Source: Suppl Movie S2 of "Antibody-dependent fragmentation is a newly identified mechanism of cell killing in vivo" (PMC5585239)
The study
The authors image the liver of living, anaesthetised mice by spinning-disk confocal microscopy to see how an injected antibody against a surface protein affects immune cells inside the blood vessels.

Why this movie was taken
It is part of the basic description of the antibody treatment. The mouse is a CXCR6-GFP knock-in; at least 60–80% of GFP-positive liver cells are invariant natural killer T (iNKT) cells. Antibody CXCR3-173, against the chemokine receptor CXCR3, was injected into the blood and imaging began immediately. Bright green: iNKT cells. Dull green: hepatocytes lining the sinusoids. Magenta: Kupffer cells, the resident liver macrophages (F4/80). Blue: sinusoids, the small liver vessels (PECAM-1). Single panel, no printed clock. The legend states 4 frames per minute for 30 min, but the file has 174 frames, so the time per frame is unsure. Scale bar 20 µm.

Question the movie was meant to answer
After the antibody is given, how do iNKT cells behave in the sinusoids, and what, if anything, happens when they meet Kupffer cells?

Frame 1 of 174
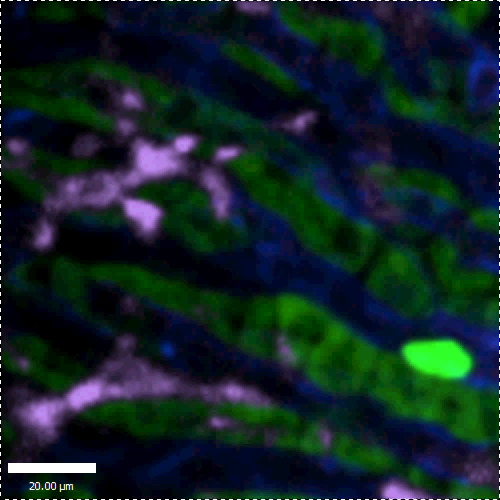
The liver is a bed of hepatocyte plates separated by sinusoids, narrow channels where slow blood brings circulating and resident immune cells into close contact. Hepatocytes show here as dull, roughly parallel cords, probably largely through autofluorescence, with PECAM-1-marked endothelium along the channels between them. Kupffer cells are anchored in these channels and sample the blood. Two large F4/80-positive networks, each about 50 µm or more across, extend branches along and across sinusoids, and smaller patches are probably processes passing through the optical plane.

iNKT cells normally patrol by crawling along the endothelium, with or against flow, and in other work they stop when activated, for example by lipid antigen on CD1d. They carry CXCR3, so the injected antibody could block chemokine sensing, signal through the receptor, or coat the cell and present its Fc tail to Fc receptors on Kupffer cells. The movie tests whether patrol continues and whether meeting a Kupffer cell changes it.

At the start, one strongly CXCR6-GFP-positive cell, probably an iNKT cell, lies in a sinusoid against a hepatocyte plate. It is smooth and oval, about 16 by 9 µm, and roughly 25–30 µm from the nearest substantial F4/80 signal, so it has no visible Kupffer contact. One frame cannot show whether it is crawling or arrested.

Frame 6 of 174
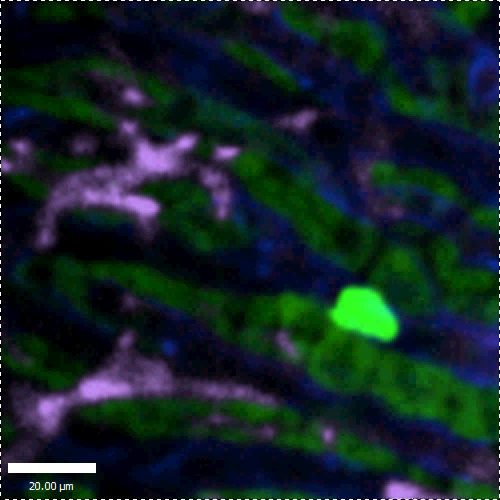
The iNKT cell is crawling, so injecting the antibody has not stopped its patrol at once. It covers about 20 µm along its sinusoid, and its steps lengthen from about 3 to 6 µm per frame. That averages roughly 15–25 µm/min across the plausible frame intervals, a crawling pace and far slower than free flow in blood; in other work hepatic iNKT cells likewise crawl along sinusoids without a directional bias (PMC7527534).

The cell pushes a blunt lobe forward, stretches, then draws in a narrower rear. This amoeboid cycle probably depends on actin-driven protrusion at the front, myosin contraction behind and brief adhesion to the endothelium. The movie does not show whether it travels with or against the flow.

The cell's path leads along the channel toward the upper Kupffer network, still about 30 µm away, so there is no contact yet. The Kupffer cells stay anchored, while the upper one's knob-like process appears to extend into a longer arm, probably routine probing, although a small focus shift could contribute.

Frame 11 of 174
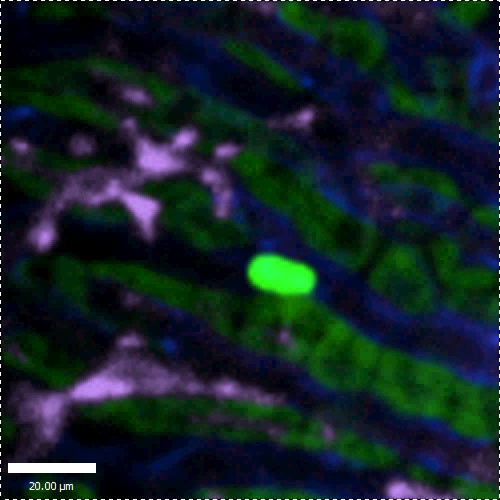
The iNKT cell keeps patrolling without arrest and is closing on the upper Kupffer cell. It crawls another 20 µm or so along the same sinusoid at a fairly even 4–5 µm per frame, with only the last step shorter, near 3 µm. One short step is not evidence of braking, because crawling lymphocytes normally vary their pace.

The cell goes from a wedge with a narrow leading tip, through a brief side bulge, to a smooth rounded capsule, so its cortex is probably being remodelled continually as protrusion and contraction alternate. Its front is now about 12 µm from the nearest F4/80-positive process, well under half the earlier gap of about 30 µm, with no visible contact.

The Kupffer cell bodies stay anchored while their processes move: the upper cell's blunt sideways arm becomes a wedge pointing into the channel ahead of the iNKT cell. Cell and wedge have therefore both narrowed the gap. This could be routine sampling of the lumen; nothing yet shows that it responds to the approaching cell.

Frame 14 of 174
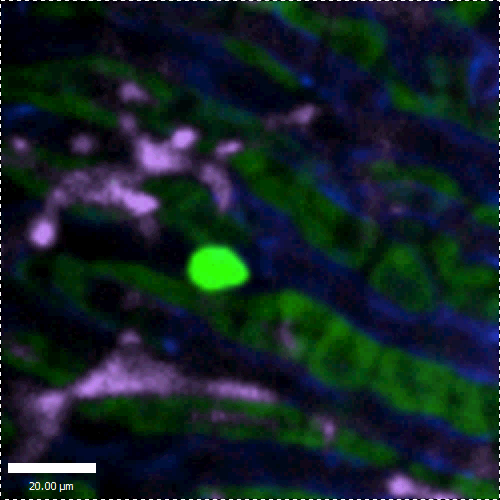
The iNKT cell is still patrolling as it comes alongside the upper Kupffer network, with no sign yet of capture or arrest. It crawls about 15 µm farther along the sinusoid, in steps of roughly 5.5, 5 and 4 µm per frame. The short step in the previous interval was therefore a passing fluctuation, and this mild slowing is within the same variation.

The cell bends into a notched, two-lobed form, then draws its rear into a taper and finishes shorter and rounder, probably as rear contraction brings the body up behind the front.

The F4/80-positive wedge ahead of it does not reach out further. Its strong signal shrinks back toward the Kupffer branch, leaving a faint tip, so the process has either partly retracted or tilted out of the optical plane. This weakens any idea that it was extending toward the iNKT cell. That tip is now about 11 µm away, and a nearer arm lies about 8 µm away, partly behind hepatocyte tissue; visible contact has not begun.

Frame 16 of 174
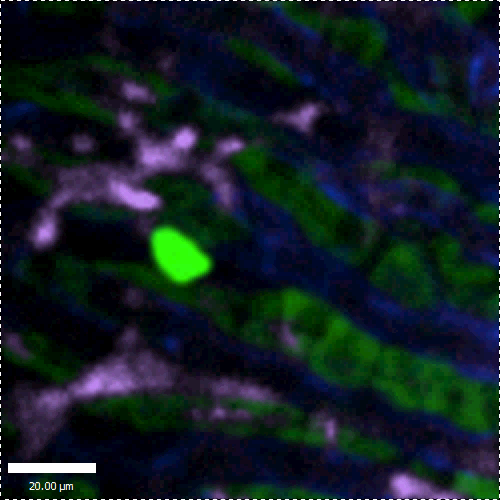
The iNKT cell has come up to the upper Kupffer cell, and this is the first moment when contact is plausible. It crawls about 9 µm more, in steps of roughly 5 and then 4 µm, so it arrives at ordinary patrol speed rather than being pulled in or stopped.

The cell also reshapes, going from a compact oval to a longer body of about 16 µm. Its blunt front now swings toward the Kupffer arm and its rear angles back into the channel. Protrusion has probably shifted to that side, either because the cell senses the macrophage or simply because the vessel and hepatocyte plate steer it there.

The leading edge lies within about 1–2 µm of the faint F4/80-positive process and 4 µm from the strongly marked arm. Membranes could already touch through dim or out-of-plane processes, but adhesion is not shown. The Kupffer arm barely moves, so the iNKT cell's crawling closes the gap.

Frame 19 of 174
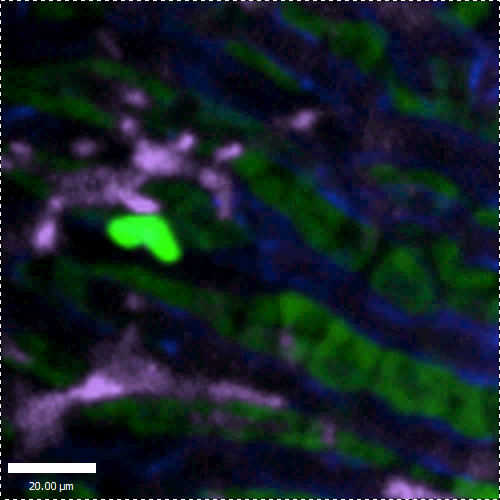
The iNKT cell now makes what looks like its first contact with the upper Kupffer cell. By frame 17 its narrow front meets the F4/80-bright arm, then turns and advances along the arm's underside, so the touching edge broadens from a tip to about 6–7 µm and persists for three frames. Membranes are probably in contact, though optical resolution cannot prove it.

The cell is not yet captured. It still moves about 9 µm overall, but its steps shorten from roughly 4 to 3 and then 2 µm. It sends a rounded lobe down the channel beyond the contact while its rear narrows, bending the body. Active protrusion probably continues while the touching side is held, by adhesion molecules or by Fc receptors binding antibody on the cell; squeezing around an obstacle would look similar.

The Kupffer arm shifts little beyond tissue drift and does not wrap the cell. A paler spot stays fixed at the bend near the earlier faint process, possibly a Kupffer extension overlapping the cell. Whether slowing becomes arrest is the next test.

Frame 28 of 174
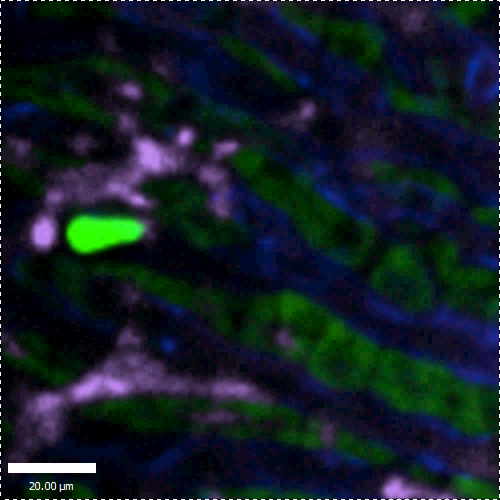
The iNKT cell changes from steady patrol to a stop-and-start search beside the upper Kupffer cell. The trailing tail retracts, then the front advances about 5 µm, withdraws about 6 µm by frame 25 as the cell rounds into a compact block, and extends again. Net travel is only about 9 µm in nine frames, so the earlier slowing has become a pause, although the cell is still motile.

The rear barely moves between frames 21 and 25 and lags during the final stretch to about 18 µm. A paler patch stays near that end, now bordered by faint F4/80 signal. This favours a local tether, probably a thin Kupffer process held by adhesion molecules or antibody–Fc receptor binding, but an ordinary pause with overlap in depth is possible.

The broad contact with the arm has opened to a gap of roughly 2 µm. The new front lies 2–3 µm from the Kupffer cell's knob farther along the channel. The knob holds its place, so the iNKT cell's own protrusion is closing that gap.

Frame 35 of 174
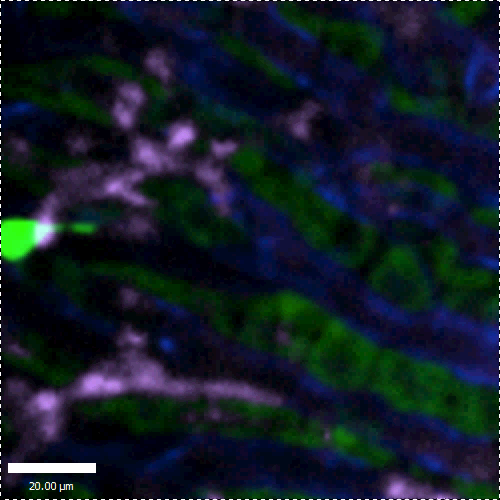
The iNKT cell resumes forward crawling and makes close contact with the upper Kupffer cell's knob, but is not arrested by it. Its front reaches the knob by frame 29, then advances past it at about 2–3 µm per frame, slower than earlier patrol. The body follows while the knob stays anchored; their signals overlap, so the cell is pressed against it or sliding over or under it.

From frame 33 the rear thins into a tail, which by frame 35 is a faint strand about 10 µm long reaching back through the contact. Front protrusion is probably outpacing rear release, with the knob gripping the cell through adhesion molecules or antibody–Fc receptor binding; ordinary uropod stretching in a tight passage would look similar.

The rear leaves behind the faint F4/80 patch I proposed as a tether, so any hold there was temporary. The body is now partly beyond the field, so its full extent and speed can no longer be judged. A strand linking the knob to the Kupffer arm becomes clearer, but nothing shows engulfment.

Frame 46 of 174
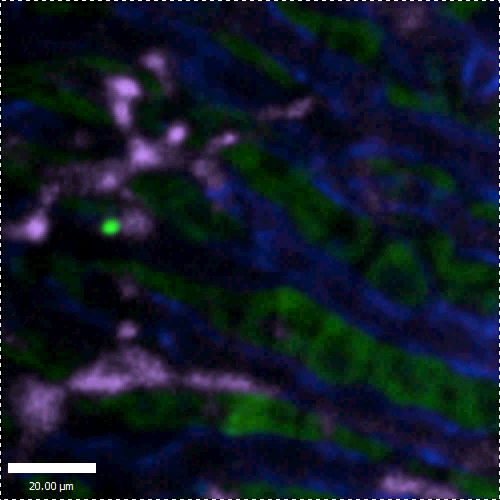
The iNKT cell breaks free of the upper Kupffer cell and leaves a piece of itself behind. By frame 37 its tail has parted; the body then squeezes past the knob as a narrowing strand and has left the field by frame 42. The contact was therefore neither arrest nor capture within view.

The Kupffer cell follows as well as holds. As the last GFP leaves, an F4/80-positive strand at least 7 µm long, absent before the cell passed, runs from the knob along the departing cell's path to the edge of the field and stays there. The cell probably drew this process out while still attached to it, though active extension would look the same.

The GFP-positive remnant rounds from a streak into a spot about 4 µm across and creeps about 6–7 µm back to the faint F4/80 patch, away from the departing cell. Front traction probably snapped a held uropod, and membrane tension rounded the piece. A dim Kupffer process may be reeling it in, by antibody–Fc receptor binding or adhesion molecules, though recoil or flow could also move it. Uptake is not shown.

A second, dimmer GFP-positive cell, possibly an iNKT cell partly out of focus, advances about 20 µm, at roughly 2 µm per frame, to lie alongside the lower Kupffer cell's long arm.

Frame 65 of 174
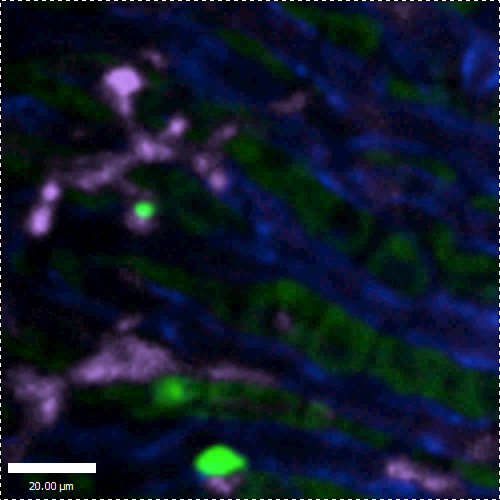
The upper Kupffer cell probably takes hold of the fragment left by the departed iNKT cell. The GFP-positive remnant creeps about 8 µm farther, stretching into the F4/80 patch by frame 49, overlapping it by frame 52 and settling there from about frame 56. F4/80 signal now rims it, and a thin strand links the patch to the Kupffer arm. This favours active capture and a persistent tether; adhesion molecules or antibody–Fc receptor binding could drive it. Enclosure in one optical plane does not prove engulfment or digestion.

The Kupffer process drawn out behind the departing cell withdraws into the knob by about frame 58, with no visible GFP-positive piece on it, so that hold, if it was one, has ended.

Patrol continues elsewhere. A bright, probable iNKT cell shows only its edge for about eight frames, shifting back and forth beside a small F4/80-positive patch at the border of the field, so whether it paused there cannot be judged. From frame 55 it crawls over 40 µm at 4–5 µm per frame and passes alongside another patch, so antibody exposure plus proximity does not inevitably cause arrest. The dim GFP-positive cell nears the lower Kupffer body, apparently shifting back around frame 62, though its depth and identity are uncertain.

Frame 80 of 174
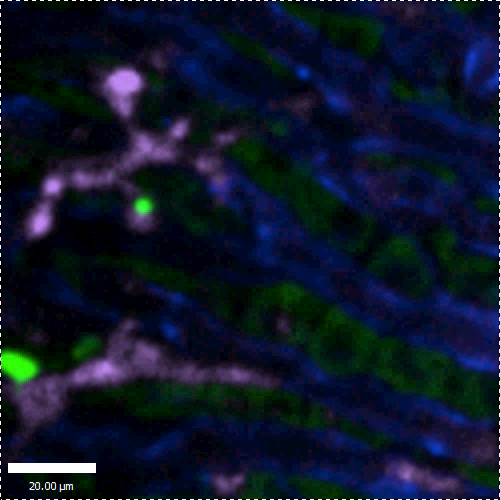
The bright iNKT cell leaves the small F4/80 patch without stopping, then slows when it meets the lower Kupffer cell. It crawls at about 5–6 µm per frame until frame 73, then averages about 2 µm per frame as it bends into a strip 14–15 µm long and works around the macrophage's flank. By frame 80 it is still pressed against the Kupffer cell at the edge of the field. This is the second slowing at a large Kupffer cell, which suggests adhesion, possibly through antibody and Fc receptors, although turning in a tight vessel could also slow the cell.

The dim GFP-positive cell fades beside the Kupffer body, shows as a faint spot within its outline at frames 75–77, and a similar cell appears on the far side by frame 80. It probably slipped over or under the macrophage.

The remnant stays held, round and bright. GFP dims in acid, so nothing yet indicates digestion, and F4/80 signal now lies mainly on one side, weakening the case for enclosure.

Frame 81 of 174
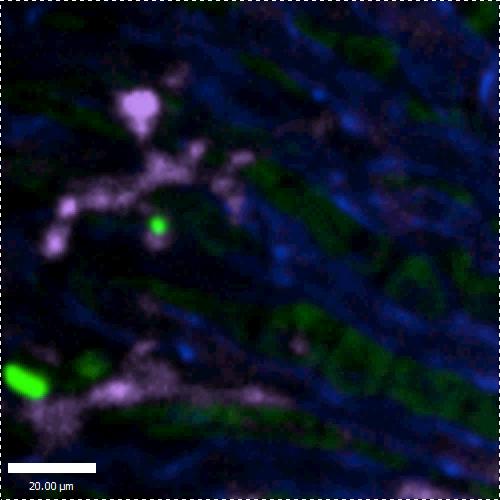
The upper Kupffer cell keeps its hold on the iNKT fragment, and the bright iNKT cell stays slow against the lower Kupffer cell. The whole tissue jumps about 6 µm, probably from breathing or a stage shift, so only movement relative to neighbouring cells counts. The remnant travels with the Kupffer arm and F4/80 patch to within a fraction of a micrometre, which fits physical attachment, although anything lodged in the tissue would also move along. It stays round and bright, with F4/80 signal on one side, so uptake is still unproven.

The shift brings the bright iNKT cell into full view as a smooth capsule about 12 µm long, one end touching the Kupffer flank. It moves only about 1 µm relative to the macrophage, continuing the slowdown, but one interval cannot establish arrest. The dim GFP-positive cell shifts about 2–3 µm away from the Kupffer body, toward the bright cell, so it does not appear captured.

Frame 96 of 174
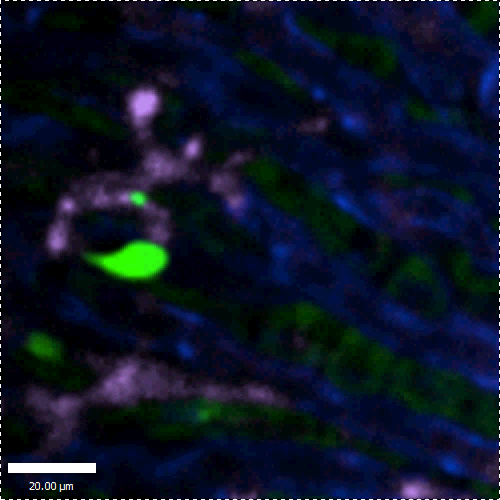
The upper Kupffer cell hauls the iNKT fragment inward. Between frames 81 and 86 the remnant moves about 7 µm from the F4/80 patch to the main arm, then stays there. It shifts relative to an anchored arm, so passive lodging is now unlikely; a process linking patch and arm becomes clearer, and its actomyosin probably drives transport. The remnant still shines, and whether it lies inside or on the surface is unresolved.

The bright iNKT cell leaves the lower Kupffer cell, but its rear is held back. From frame 82 it trails a tail whose end abuts the macrophage; the body is gone by frame 85 and the tail slides out by about frame 88. A lower Kupffer process advances into the tail's path, reaching farthest at frame 89, and withdraws by frame 93. This looks like a tether that yields, although whether a piece broke off is out of view.

A bright GFP-positive cell then enters by the upper knob, too far away to be easily the same cell; it could be the first one returning. It overlaps the knob, pinches into a dumbbell and pulls its rear through intact, at an uneven 1–5 µm per frame. Its front now abuts the process that held the remnant, setting up a second test of capture.

The dim cell ends about 11 µm farther from the lower Kupffer body, uncaptured.

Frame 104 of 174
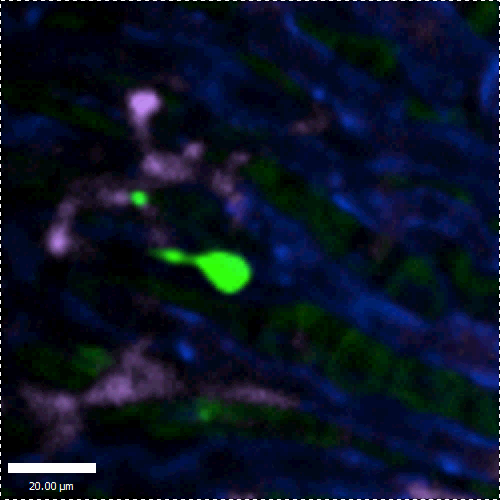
The bright iNKT cell passes the second test without being captured, but its rear is briefly held at the upper Kupffer cell's process. It keeps crawling, about 20 µm in eight frames at 2–3 µm each, still slower than early patrol. It trails a thin tail at frames 99–100 and draws it in by frame 101. Its side meanwhile bulges against the process. By frame 103 a second, beaded tail lies at the process tip, joined to the body by a narrow neck; by frame 104 the bead has slid forward while a fine end lags. A local grip through adhesion molecules or antibody–Fc receptor binding probably stretches the uropod, though ordinary slow rear release could also do so. No new fragment has broken off.

The old remnant stays bright on its arm while the process beyond it dims, retracting or leaving focus.

The dim cell turns back about 10 µm toward the lower Kupffer cell, which raises a pointed extension beside it; contact is uncertain.

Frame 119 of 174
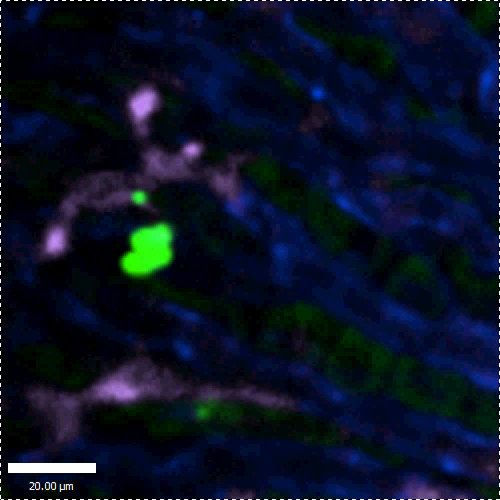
The iNKT cell reverses polarity and crawls back to the upper Kupffer cell, reopening the capture test I called passed. It first pulls clear of the process with its tail intact. By frame 109 that tail has thickened into a lobe, probably a new front. The cell rounds by frame 111, then retraces its path at about 3, then 5 µm per frame.

No F4/80 strand spans the gap, and the return is fastest well after the turn, so active crawling explains it better than elastic recoil. A chemotactic or contact cue could draw it back, but lymphocytes on patrol also reverse spontaneously.

By frame 117 it meets the process tip. By frame 119 it is kinked into two lobes, the upper one overlapping F4/80 signal, and its advance has eased to about 3 µm per frame. This favours renewed adhesion, not yet arrest. The remnant, still bright on its arm, is about 5 µm away.

The dim cell fades beside the lower Kupffer cell, probably leaving focus; uptake is not shown.

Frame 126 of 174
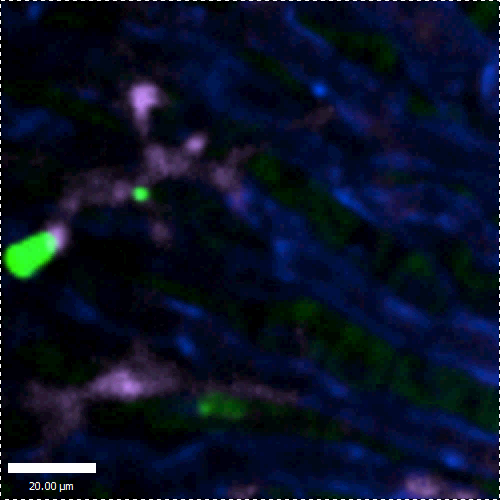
The iNKT cell comes through the renewed contact without being captured, then immediately meets the same Kupffer cell at another site. Its upper lobe draws into a short tail overlapping the process tip at frame 120 and comes away intact by frame 121, when the step lengthens from about 3 to 6 µm. The tip stays behind as a faint F4/80 patch, so this grip was probably weak, its adhesive bonds yielding to rear contraction.

By frame 123 the cell reaches the knob. It slows to about 3–4 µm per frame, extends a lobe up the arm at frame 125, then shifts about 5 µm to the far side. Only its rear still overlaps the knob, which stays anchored. The cell may be probing the macrophage surface or steering around an obstacle; repeated brief slowing argues against stable arrest so far.

The remnant remains bright on its arm. The dim patrolling cell does not reappear. A different GFP-positive body brightens under the lower Kupffer cell's long arm: it had been a nearly stationary spot there since about frame 90, nearly 30 µm from where the patrolling cell faded and visible at the same time as it. It now spreads into a cell-sized form, probably a second dim cell coming into focus.

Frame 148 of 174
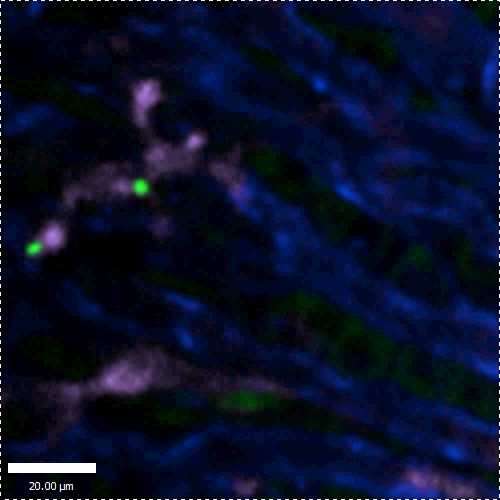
The upper Kupffer cell apparently takes a second piece from a patrolling iNKT cell, and this piece too is drawn back to it. By frame 130 the cell crawls off, its rear stretched into a tail pointing at the knob. By frame 133 the body is outside the field, and a faint F4/80-positive strand runs from the knob to the tail's tip, probably a Kupffer process gripping it.

The tail becomes beaded and slips to the border of the field by frame 137. A GFP-positive fragment about 4 µm long comes back into view at frame 139, about 17 µm from the knob and at the end of the strand. It moves along the same path at 1–2.5 µm per frame, slowing until it abuts the knob. The break occurred out of view, so its source is inferred. Slow, steady return along a visible strand favours reeling over elastic recoil.

In other work, cells bearing Fc receptors, including macrophages, strip antibody-coated membrane from target cells (trogocytosis; PMC9326535), which would fit, though this movie alone cannot exclude other adhesion. The first remnant stays bright, so digestion is still unproven.

The second dim cell, under the lower Kupffer cell's long arm, draws in its rear and shifts about 11 µm along the arm by frame 134, so it is still motile there.

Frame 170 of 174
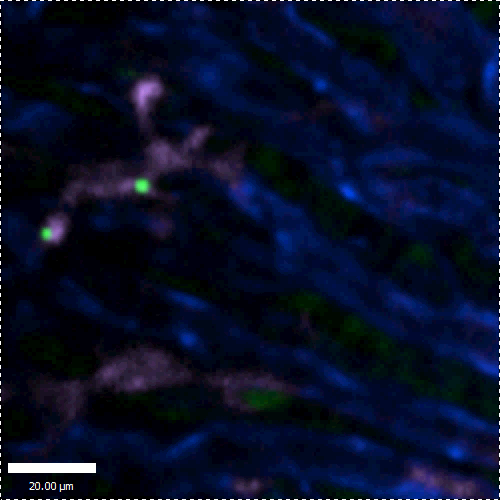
The upper Kupffer cell keeps both iNKT-derived fragments and draws the second one tighter against its knob. This piece first rounds from about 4 µm long to a spot near 2.5 µm by frame 155, probably as cortical tension closes up a detached piece no longer under pull. The distance between their centres then falls from about 5 to 2 µm, and their signals overlap by frame 170. The knob itself shifts only about 1–2 µm, so retraction of a short hidden process or spreading of the contact is likely.

The second fragment's GFP falls to about half between frames 156 and 162 and dips again at 166 but recovers, which fits depth change better than acid quenching. The first remnant stays bright on its arm. Both are firmly retained, but internalisation and digestion remain unproven.

The second dim GFP-positive cell now shifts by less than 2 µm, so it has nearly stopped. From about frame 151 the lower Kupffer cell's arm sends an F4/80-positive hook around one end of it, and the hook persists to frame 170. This could be early wrapping or a hold, or overlap in depth. No bright, intact iNKT cell is seen returning, so capture gets no further test.

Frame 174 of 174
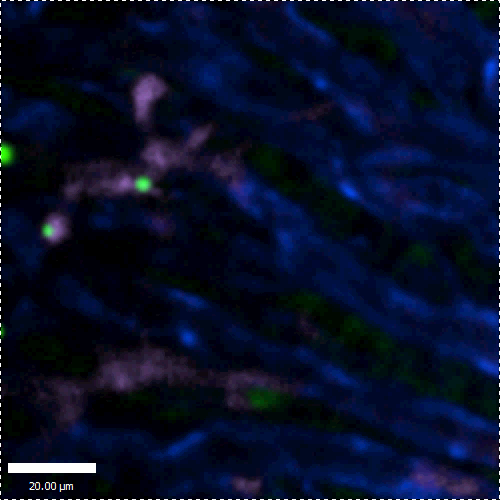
The upper Kupffer cell keeps both iNKT-derived fragments to the end of the movie. The second now sits slightly farther into the F4/80-positive knob, with macrophage signal around more of it, but the shift is under 1 µm and could be a change of depth. The first has stayed near this macrophage for about 120 frames, roughly 20–30 minutes, with almost unchanged GFP, so if it was internalised, it has probably not reached a strongly acidic compartment.

Patrol in the surrounding sinusoids also continues: by frame 174 the rounded edge of a bright GFP-positive cell, probably an iNKT cell, enters about 15 µm from the Kupffer arm, too late to test contact. The second dim cell stays beside the lower Kupffer arm, with an F4/80-positive hook still curved around one end but not enclosing it.

Overall, the iNKT cells shown keep crawling after antibody, slow at Kupffer cells, and apparently lose pieces to one of them rather than being captured whole. Fc receptor-driven trogocytosis fits, but this movie cannot separate it from other adhesion.

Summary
Kupffer cells stay anchored in the sinusoids while iNKT cells patrol past by amoeboid crawling. Times are approximate, assuming 10–15 s per frame. After antibody injection, a bright, probable iNKT cell crawls about 4–5 µm per frame until it touches the upper Kupffer cell at frame 17 (3–4 min). It pauses, moves on, and by frame 37 (6–9 min) its stretched tail parts. The Kupffer cell apparently keeps this fragment, which moves to its main arm by frame 86 (14–21 min).

Another bright cell slows at the lower Kupffer cell around frames 73–81, then leaves, its tail trailing from the macrophage until about frame 88. A cell entering near the upper one passes, reverses, returns by frame 119 (20–30 min) and leaves again by frame 133. A second fragment comes into view at frame 139 (23–35 min) and moves back to the Kupffer knob. Both fragments remain at frame 174 (29–43 min). Antibody–Fc receptor binding probably drives the grip, although ordinary adhesion is possible.

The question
The movie answers partly. After antibody, iNKT cells keep patrolling. They tend to slow or pause at large Kupffer cells (frames 17–35, 73–81, 96–104 and 119–126), but one passes a small F4/80-positive patch without stopping (frames 64–66). No bright cell is seen captured whole. The upper Kupffer cell instead retains one piece whose separation is visible (frames 35–46, held at 65 and 86) and probably a second, whose break occurred out of view (frames 130–174). This looks like trogocytosis, but one plane cannot prove uptake.

This movie has no control of its own. The study's companion movies help: small, persistent bright GFP-positive pieces appear in the other two CXCR3-173 movies (S3 and S4) but not with isotype antibody (S5) or deglycosylated CXCR3-173 (S8). Removing the Fc glycan disables antibody effector functions (PMC10042849), so this supports an Fc-dependent grip. It is one movie per control, and the basal movie (S1) also contains a small, nearly stationary round GFP-positive spot of unseen origin, so a spot alone does not prove antibody-driven loss. Whether antibody causes the slowing was not tested.

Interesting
First, Kupffer processes seem to follow departing cells. F4/80-positive strands appear along the exit path of the first cell (frames 41–57), of the cell at the lower Kupffer cell (frames 86–91) and of the cell that probably yields the second fragment (frames 133–140); only the last is seen returning a fragment, at 1–2.5 µm per frame. I am fairly sure of the strands and moderately sure of transport, less of whether the processes are pulled out or grow. Fast volumetric imaging with membrane-labelled Kupffer cells, with Fc receptor blockade, would test it.

Second, the first fragment keeps its GFP almost unchanged for about 137 frames after separation (23–34 min). It may remain on the surface or in a weakly acidic compartment. Retention is clear; location is not. A pH-sensitive label and lysosome marker would separate these possibilities.

Third, an iNKT cell reverses between frames 104 and 119 and returns to the Kupffer cell that had just held its tail. This could be attraction, contact memory or a random turn; one event gives low confidence. Tracking many cells and comparing return rates with simulated patrol and control antibody would test it.

